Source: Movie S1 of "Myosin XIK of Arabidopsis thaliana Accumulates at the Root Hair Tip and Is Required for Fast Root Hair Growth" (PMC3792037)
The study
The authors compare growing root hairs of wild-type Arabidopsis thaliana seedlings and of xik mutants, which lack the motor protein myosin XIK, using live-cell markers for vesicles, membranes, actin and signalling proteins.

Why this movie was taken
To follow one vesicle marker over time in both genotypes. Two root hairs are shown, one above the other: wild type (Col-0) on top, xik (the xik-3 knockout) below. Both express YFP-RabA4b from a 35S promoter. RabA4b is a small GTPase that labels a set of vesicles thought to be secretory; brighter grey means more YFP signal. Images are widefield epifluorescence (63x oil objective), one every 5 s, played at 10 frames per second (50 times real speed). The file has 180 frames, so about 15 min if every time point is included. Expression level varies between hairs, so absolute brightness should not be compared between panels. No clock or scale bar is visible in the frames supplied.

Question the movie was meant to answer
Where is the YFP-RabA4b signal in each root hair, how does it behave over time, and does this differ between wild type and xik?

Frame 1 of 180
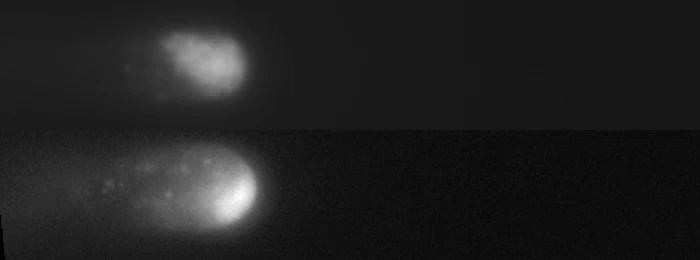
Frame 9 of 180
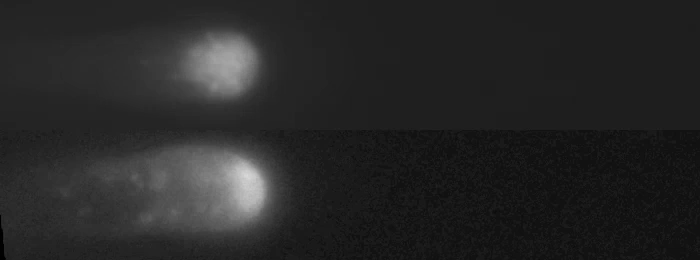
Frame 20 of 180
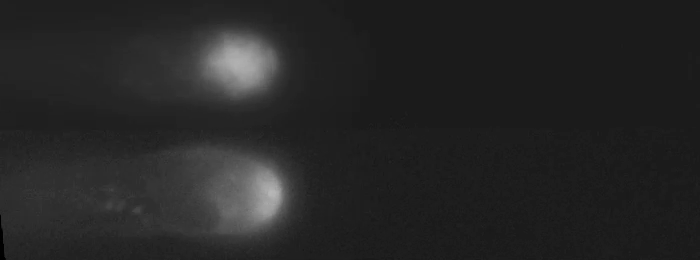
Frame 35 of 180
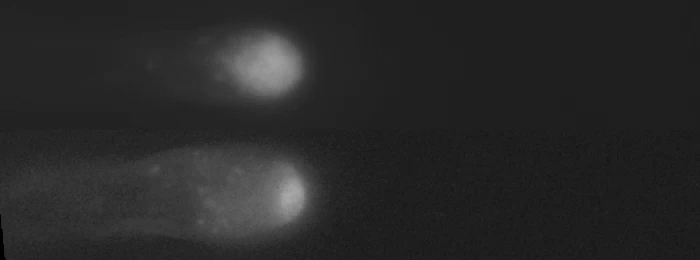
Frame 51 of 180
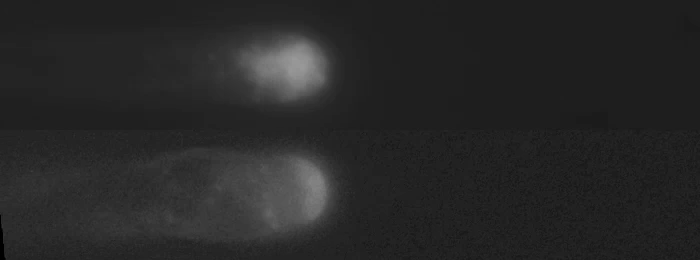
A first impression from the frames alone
The xik RabA4b cap scatters and regathers in one or a few 5 s steps, sometimes on the opposite flank. Frames show a strong cap at frame 1, haze at 6, a cap at 9, haze at 31, a compact cap at 35, a very tight one at 41 and a weak crescent at 51-57. Notes record some transitions within a single 5 s interval. The dome outline stays visible and puncta persist through several losses. Wild type reshapes its pool but rarely loses its focus. Inference: without XIK the tip may switch between clustered and dispersed states, for example because vesicles crowd and scatter on shifting fine actin, or because RabA4b leaves and rejoins membranes. This is too fast for new synthesis. One hair per genotype limits it.

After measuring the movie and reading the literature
Vesicle cap flickers in one mutant root hair
In one root hair lacking the motor protein myosin XIK, the bright cap of secretory-vesicle marker at the growing tip repeatedly spreads out and re-forms within about 5 to 20 seconds; the paper already reports this kind of loss and recovery, in normal hairs as well.

What cannot be decided comes first: this is one xik hair beside one wild-type hair, with no z-stack and no second xik RabA4b movie, so neither genotype nor mechanism can be tested.

Growing root hairs gather secretory vesicles at the tip. The reader saw the RabA4b cap of the xik hair break up and re-form within single 5 s steps. That is real. A gain-independent measure of cap compactness falls from 1.91 to 1.54 between frames 4 and 5, from 2.21 to 1.77 between 41 and 42, and runs 1.92, 1.54, 2.08 over 54-56. Large peak steps number 28/179 in xik and 0/179 in wild type, throughout the movie; other settings give 21-28 and 0-5, although in the shortest window the compactness steps of the two hairs are alike. Noise is about ten times smaller. The dome mean changes only about a quarter as much as the peak, so signal chiefly spreads. Whole-cell defocus is unlikely: matched blur would erase puncta and flank edges that persist. Apical edge slope does fall with compactness, and frame 6 is somewhat soft. The flank jump over frames 4-8 is clear, but across 10 losses side-switching is at chance. A cap rolling out of the focal plane remains possible.

Does lack of XIK cause it? Cannot tell. In favour, dispersals implanted into wild-type frames are detected in 73-98% of cases at the blur that matches real losses, so the larger wild-type pool does not hide them. One XIK-rescued hair (Movie S6) is also steadier: 3/107 large changes at 5 s lag. Against, a Col-0 hair in Fig. 2A loses its cap at 1 min, and the paper states that both genotypes frequently show 'stochastic loss and recovery', with CVs not significantly different, p=0.1945. That comparison has limited power: about 11 and 7 points are visible in Fig. 2C, though the legend says 15 and 13.

So the event itself is in the source paper, with this movie cited. Elsewhere, RabA4b dissipation, re-formation and shifting are described for ark1 hairs (PMC3871054), and an oscillating RabA1d tip signal is known (PMC4180857). What is left is narrow: in one xik hair the cap disperses within single 5 s steps while dome signal is mostly conserved, which the published mean intensity of an apical circle would largely miss. Scoring compactness in the authors' existing hairs, plus z-stacks with a membrane marker, would settle whether this is genotype or one cell.

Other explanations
(1) Loss of XIK itself makes the cap less stable, about 25%. For: the step counts and implant test above; lag-1 autocorrelation of f 0.15 xik vs 0.42 WT, of side position 0.29 vs 0.65; Fig. 2C xik mean slightly higher, with about 7 xik and 11 Col-0 points visible although the legend says 13 and 15, so its test has limited power. Against: 1 xik hair vs 2 hairs with XIK, S6 in another fluorophore and microscope interval; the authors' claim for both genotypes. (2) Cap rolls round the 3-D dome out of the single focal plane, about 10%. Fits frames 4-8 and conserved signal; no excess flank switching over 10 losses. Not excluded without z-stacks. (3) Whole-cell defocus, under 3%. Blur matched to 14 cap/haze pairs needs sigma 11-19.5 px and cuts puncta contrast about ten-fold, yet haze frames keep puncta (0.114 to 0.110 for frames 4-5) and flank edges. Against this dismissal: compactness does correlate with apical edge slope (rho 0.33), and frame 6 has softer edges (0.035 vs 0.052); a bright apex alone would raise that slope. (4) Display scaling, under 3%: xik background rises from 13 to about 50 and anticorrelates with peak (rho -0.32); f is a ratio and survives.

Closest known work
PMC3792037 (source, opened): same event and movie, loss and recovery stated for both genotypes. PMC3871054 (opened): nearest outside paper; EYFP-RabA4b in ark1 hairs dissipates, reforms and shifts across the apex, against a consistent WT signal, with agd1 cited as similar; differs in mutant, sampling every 30 s to 1 min, and link to wavy growth. PMC4180857 (opened): GFP-RabA1d tip signal oscillates with growth; different marker and slower rhythm. rhd4-1 RabA4b fluctuations: known only from the source paper's citation, original not opened. PMC8364238 (opened by keyword): nothing relevant. Left as new: only that one xik hair does this within single 5 s steps while dome signal is mostly conserved.

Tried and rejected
Whole-cell defocus, pixel noise, duplicate frames and display gain, saturation. My own earlier explanation, that the larger WT pool hides the same motion, was tested by implanting dispersals and mostly rejected: damping is only about 10-25% (median -0.197 WT vs -0.232 xik at blur 12; 73% vs 95% detected). Loss linked to flank switching: no excess. First script failed on an import. Eight searches found no report of XIK-dependent RabA4b step kinetics.

